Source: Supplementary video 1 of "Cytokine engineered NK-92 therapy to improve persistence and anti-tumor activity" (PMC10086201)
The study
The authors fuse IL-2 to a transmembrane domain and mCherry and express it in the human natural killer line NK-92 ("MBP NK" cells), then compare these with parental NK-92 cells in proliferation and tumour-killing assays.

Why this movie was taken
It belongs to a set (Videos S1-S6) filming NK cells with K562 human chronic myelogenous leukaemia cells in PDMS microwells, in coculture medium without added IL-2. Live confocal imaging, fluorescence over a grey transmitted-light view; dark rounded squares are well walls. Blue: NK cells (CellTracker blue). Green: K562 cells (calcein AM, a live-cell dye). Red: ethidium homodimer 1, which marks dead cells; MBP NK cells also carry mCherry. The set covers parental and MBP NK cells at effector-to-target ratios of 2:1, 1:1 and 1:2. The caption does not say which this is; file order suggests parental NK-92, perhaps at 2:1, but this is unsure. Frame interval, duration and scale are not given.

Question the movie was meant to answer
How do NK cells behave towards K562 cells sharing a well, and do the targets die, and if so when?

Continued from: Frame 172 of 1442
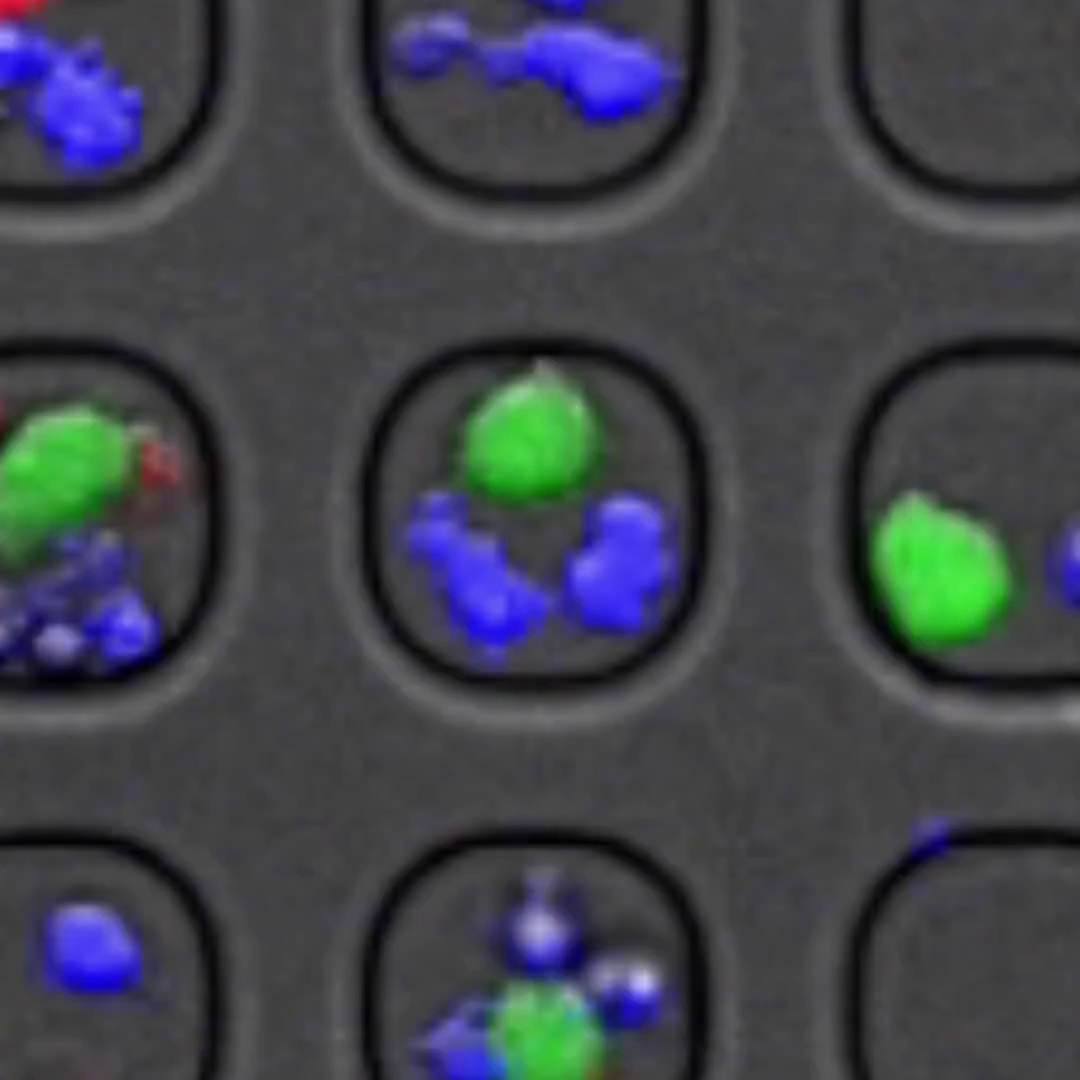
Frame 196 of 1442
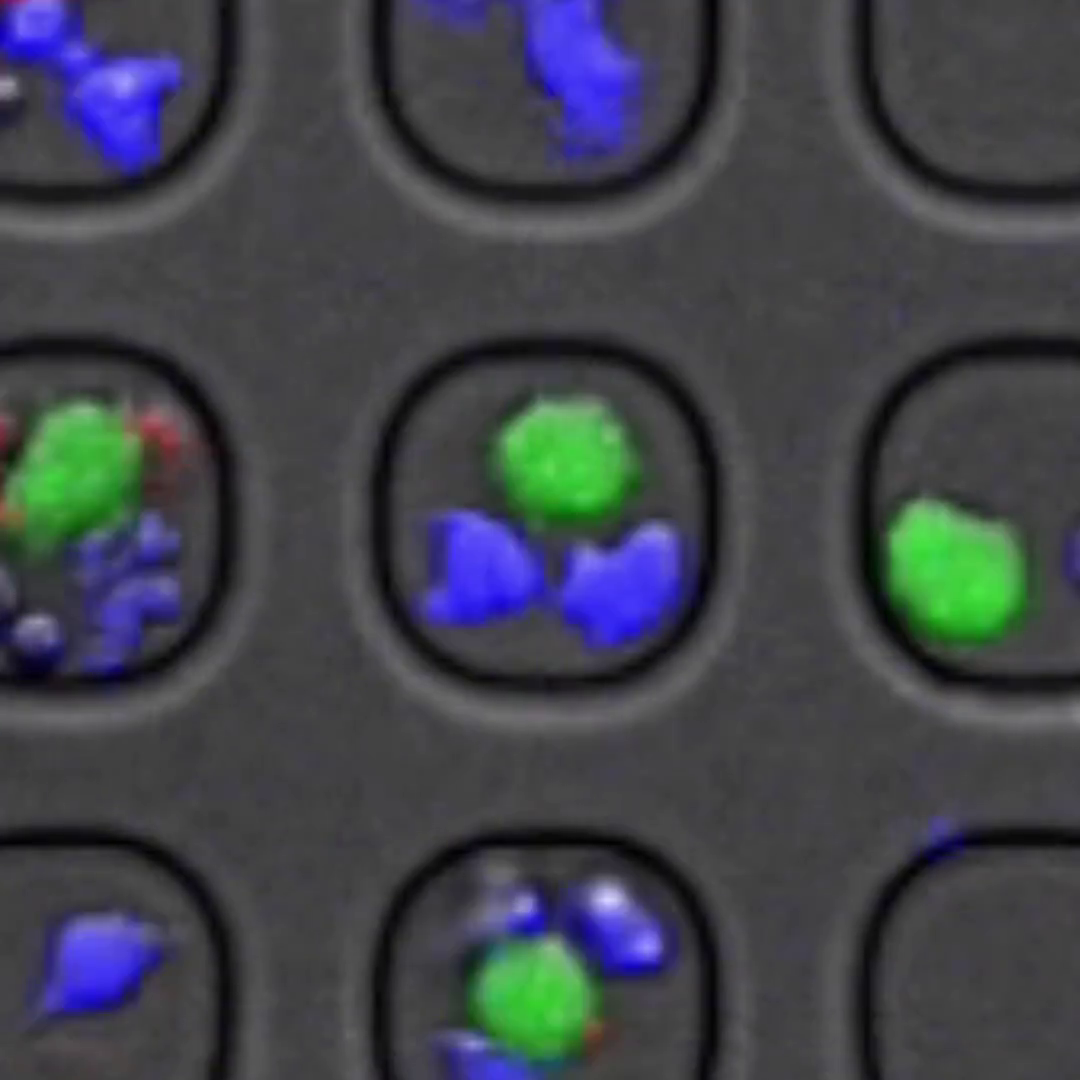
In the central well, both NK cells have turned broad, cupped faces toward the K562 cell, extending more membrane toward it than in the earlier thin-process touch. One has pulled its elongated body into a fan with a small trailing foot, while the other has spread into a crescent with two lobes facing the target. This is probably actin-driven spreading before contact, but neither cell clearly flattens onto the target, which remains round and calcein-filled.

In the well below, the target is smooth again and holds its calcein, and the ethidium-range spot sits at its outer edge. That weakens my suggestion of first membrane damage; a neighbour or debris is likelier. One upper NK cell has lengthened and regained CellTracker signal, so rounding or a focus change fits it better than death. The other remains small and faint, its fate unclear.

The lone NK cell has regrown a tail, so its rounding was a pause. Beside the earlier deaths, the NK mass is now irregular fragments, consistent with NK death, yet the K562 cell survives.

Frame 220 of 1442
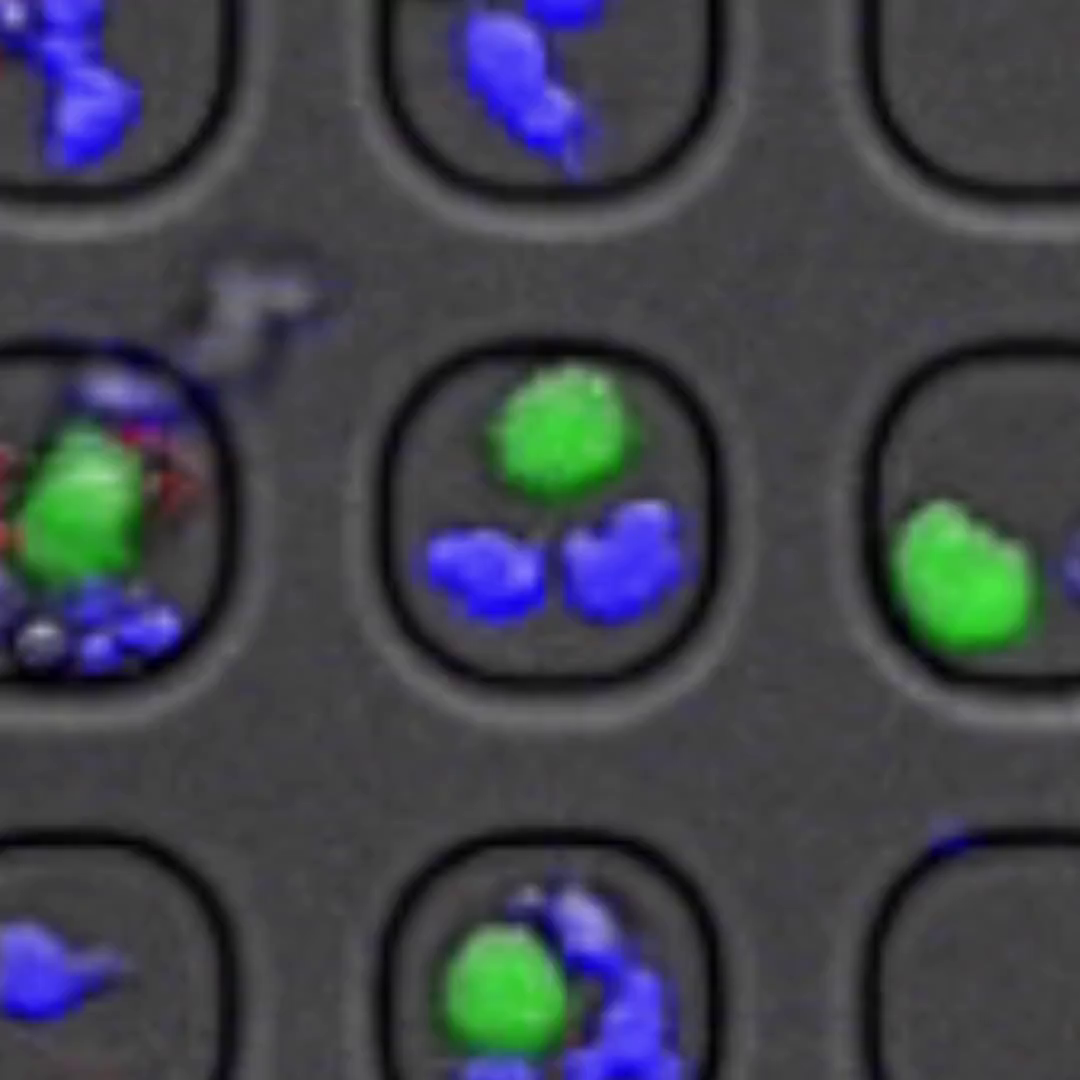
In the central well the approach has stalled: both NK cells have drawn their broad faces into compact, lobed bodies, and the K562 cell sits farther off, near the wall, round and calcein-filled. The spreading I read as preparation for contact was probably another round of probing.

Below, the NK cells now line one side of their target as an elongated chain, with stronger CellTracker signal, making rounding or defocus likelier than death for the formerly faint cells. The target remains smooth and calcein-filled, and the ethidium-range spot has almost vanished, so it did not mark progressive lysis.

The lone NK cell has moved toward its former tail side and now trails a tail behind it, suggesting reversed polarity.

Beside the earlier deaths, the NK fragments have gathered into brighter beads, so blebbing persists without clear progression. A blurred, faintly labelled body straddles that well's rim, perhaps an NK cell crossing or drifting above the wall.

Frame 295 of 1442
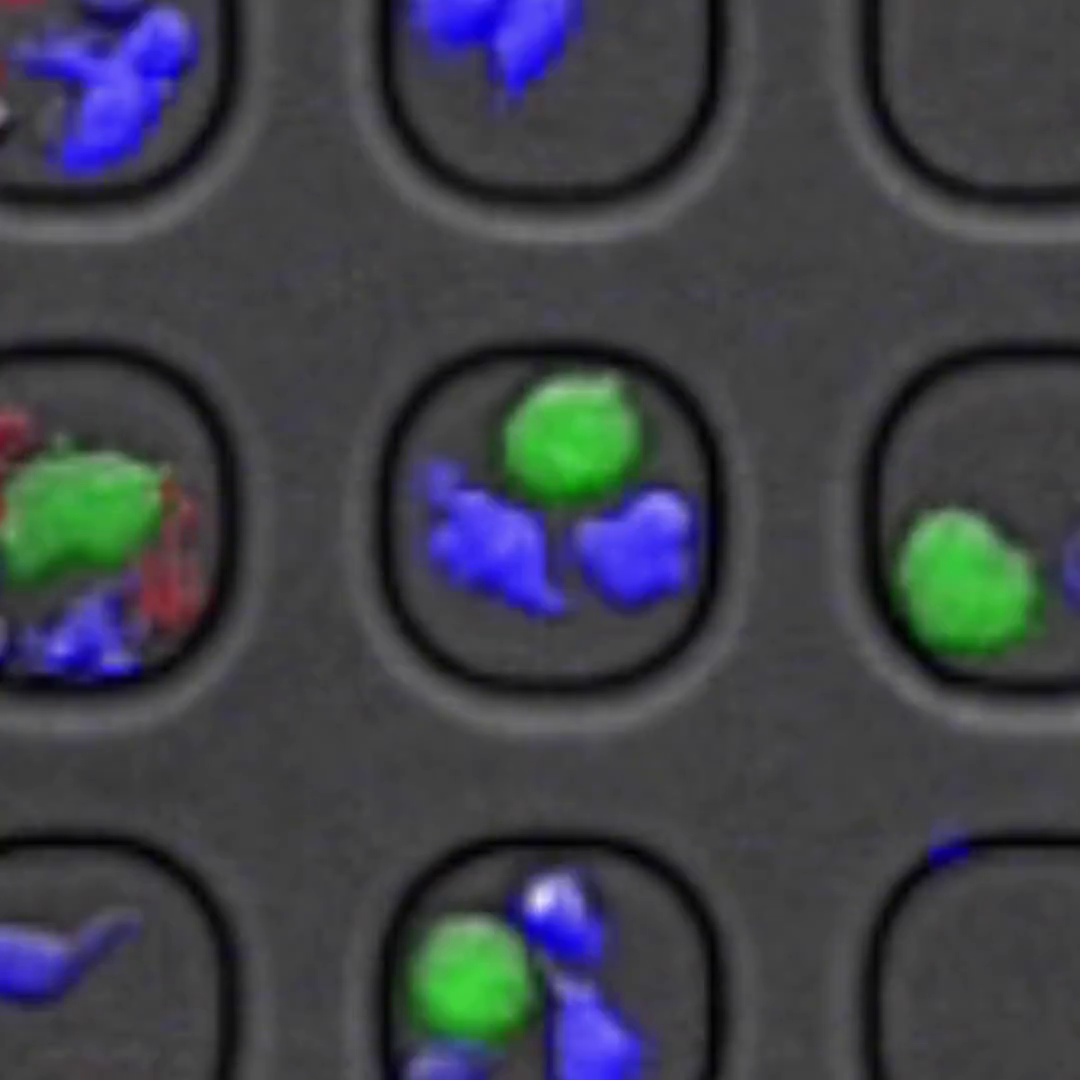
The NK cells are still probing and repolarising, with no K562 lysis evident. In the central well, one NK cell has stretched from a compact body into a broad, irregular front near the target with a tapered end pointing away, probably its uropod. Its partner stays lobed, and the gap to the K562 cell has narrowed without clear flattening onto it.

Below, the NK chain has split. The upper cell has become compact and refractile against the target, while its neighbour sends a thin process toward their meeting point. The ethidium-range spot returned briefly beneath the target at 244 and went again while the target stayed smooth and calcein-filled, so it still looks like attached debris. The lone NK cell keeps its tail, so its new polarity is stable.

Beside the earlier deaths, a dim, rounded ethidium-range body appeared in an empty corner at 244, just as blurred bodies passed over the wells, and is now joined to the older dead material. It may be a dead cell that settled in from above or slid into view; further NK death is less likely, because the NK fragments remain as a separate clump without clear ethidium. The K562 cell has reshaped but retains calcein. The blurred bodies crossed the walls and disappeared, so they were probably drifting rather than crawling.

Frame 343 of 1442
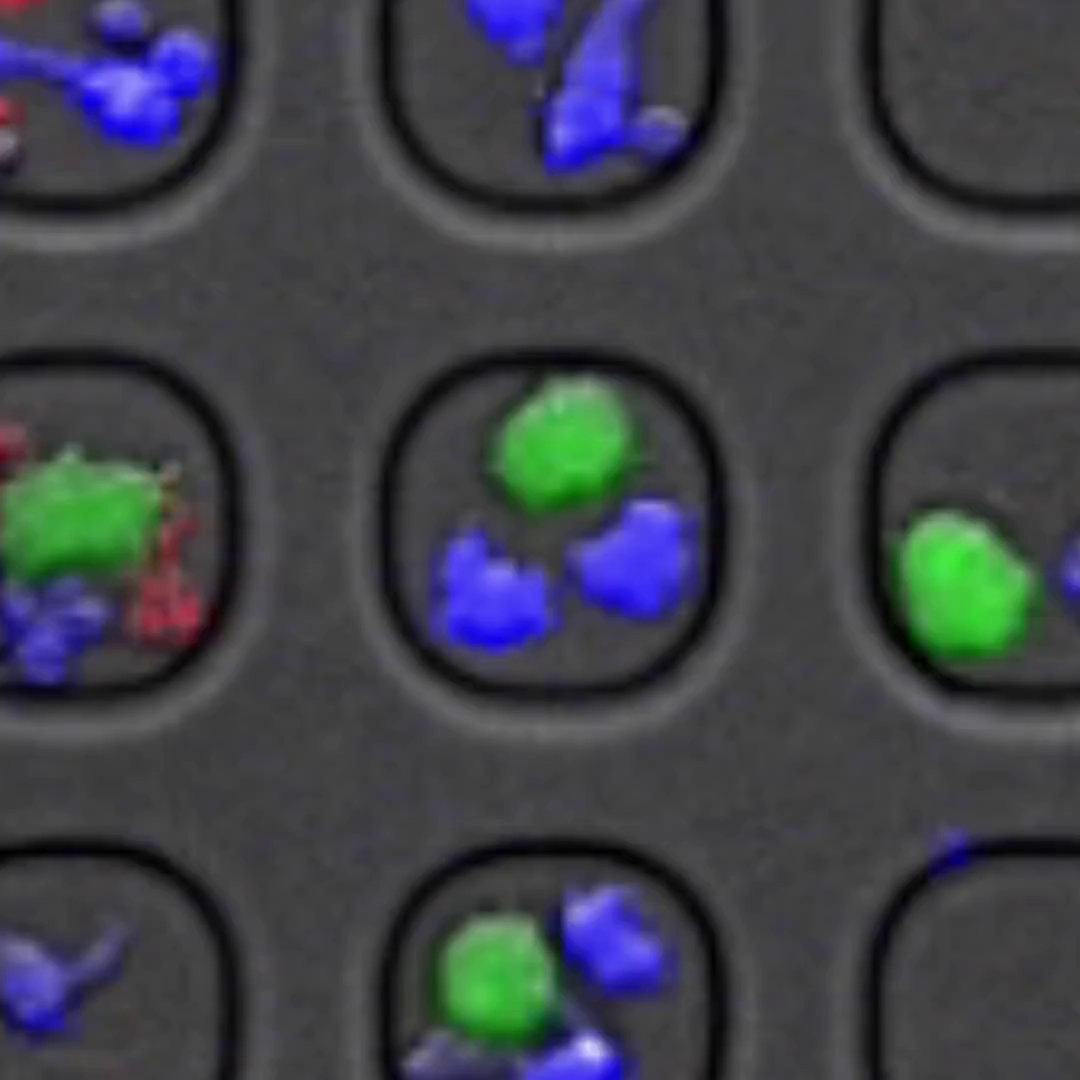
The NK cells are engaging each other as readily as their targets, and no K562 cell lyses. In the central well, one NK cell pulled in its tapered end, met its partner through a narrow bridge at one time point and let go. It now has a rounded base and two prongs facing the K562 cell, across a wider gap. Repolarising within a couple of time points suggests that the tapered end I called a uropod was temporary, with no stable target signal fixing an axis.

Below, the upper NK cell has broken its thin link with its neighbour, lost its refractile look and spread beside the target. The neighbour has shifted under the target, leaving a fine strand along its edge. The target stays smooth and calcein-filled.

Beside the earlier deaths, the NK fragments scattered into vesicles, then regrouped as a dim, grape-like cluster against the K562 cell, consistent with advanced blebbing. The ethidium-range body dimmed and then returned brighter and more granular, with a thin strand reaching the K562 cell's edge. This is probably a dead cell whose nuclear material is breaking up or taking up more dye, not a spread of injury; the K562 cell keeps its calcein.

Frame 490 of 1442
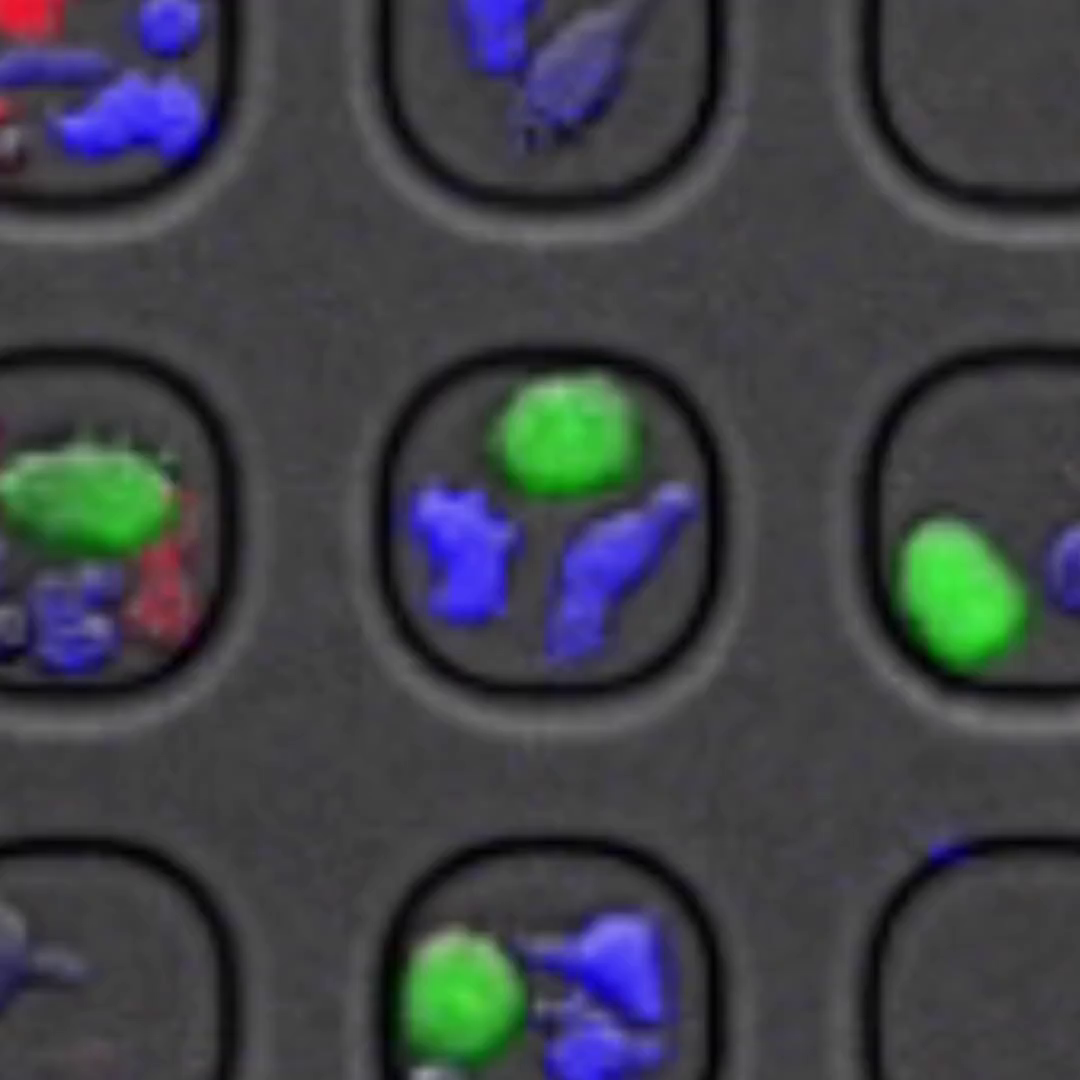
The NK cells in the well below the central one still make repeated, short-lived contacts, and their target survives them. One NK cell pressed broadly against the K562 cell, drew back, and now reaches toward it with a thin process, its wide body held away. Twice in this interval the target's calcein dimmed sharply and then returned. Dye lost through perforin-damaged membrane would not come back this way, and the NK cells dimmed too at the first dip, so the cells probably moved briefly out of the focal plane. The contact probably gave adhesion without enough signal to trigger effective degranulation.

In the central well, both NK cells reshaped beside the target without attaching; one stayed compact for most of the interval, then stretched into a spindle. In the well above, an elongated NK cell has lost much CellTracker signal but keeps its tail. The lone NK cell, with no K562 cell in view, has faded to near background too, so dye loss is probably not a sign of injury from target contact.

A strongly ethidium-bright body has come into view at the edge of the upper-left well, where NK cells have been crawling. This is a dead cell, but its identity and cause of death lie outside the field.

Beside the earlier deaths, the NK fragments remain vesicular, while the K562 cell is now a smoother oval with fine surface projections and retained calcein.

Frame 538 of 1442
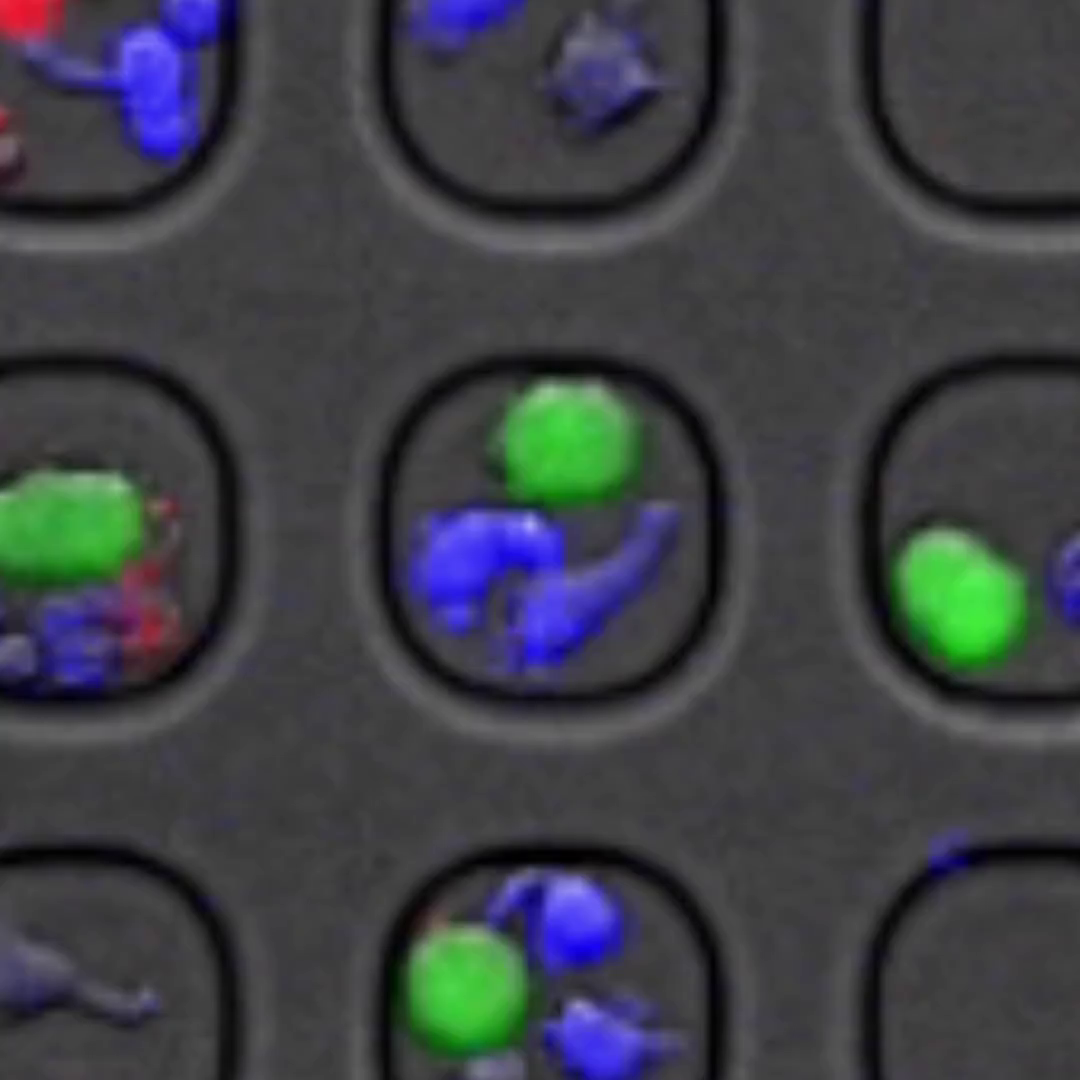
In the well below the central one, the NK cell has kept its process at the target's edge while pulling its body closer. The process first bent over toward the K562 cell's upper side, and then the body rounded up near it. This fits an adhesive tether under actomyosin tension, though contact stays narrow and the target keeps its calcein. A faint ethidium-range spot at its far margin sits outside the calcein-filled body, so it is more likely debris than lysis.

In the central well, one NK cell swung toward the target, then arched over its partner, so NK–NK contact again competes with target contact. The partner has a ruffled broad end away from the K562 cell and a thin, dim tail toward it, so it is probably polarised away.

The faint NK cell above withdrew its tail and contracted into a spiky body, perhaps with retraction fibres; no ethidium entry marks death. In the neighbouring well, the K562 cell has become two-lobed but stays bright, so division or two overlapping cells are possible.

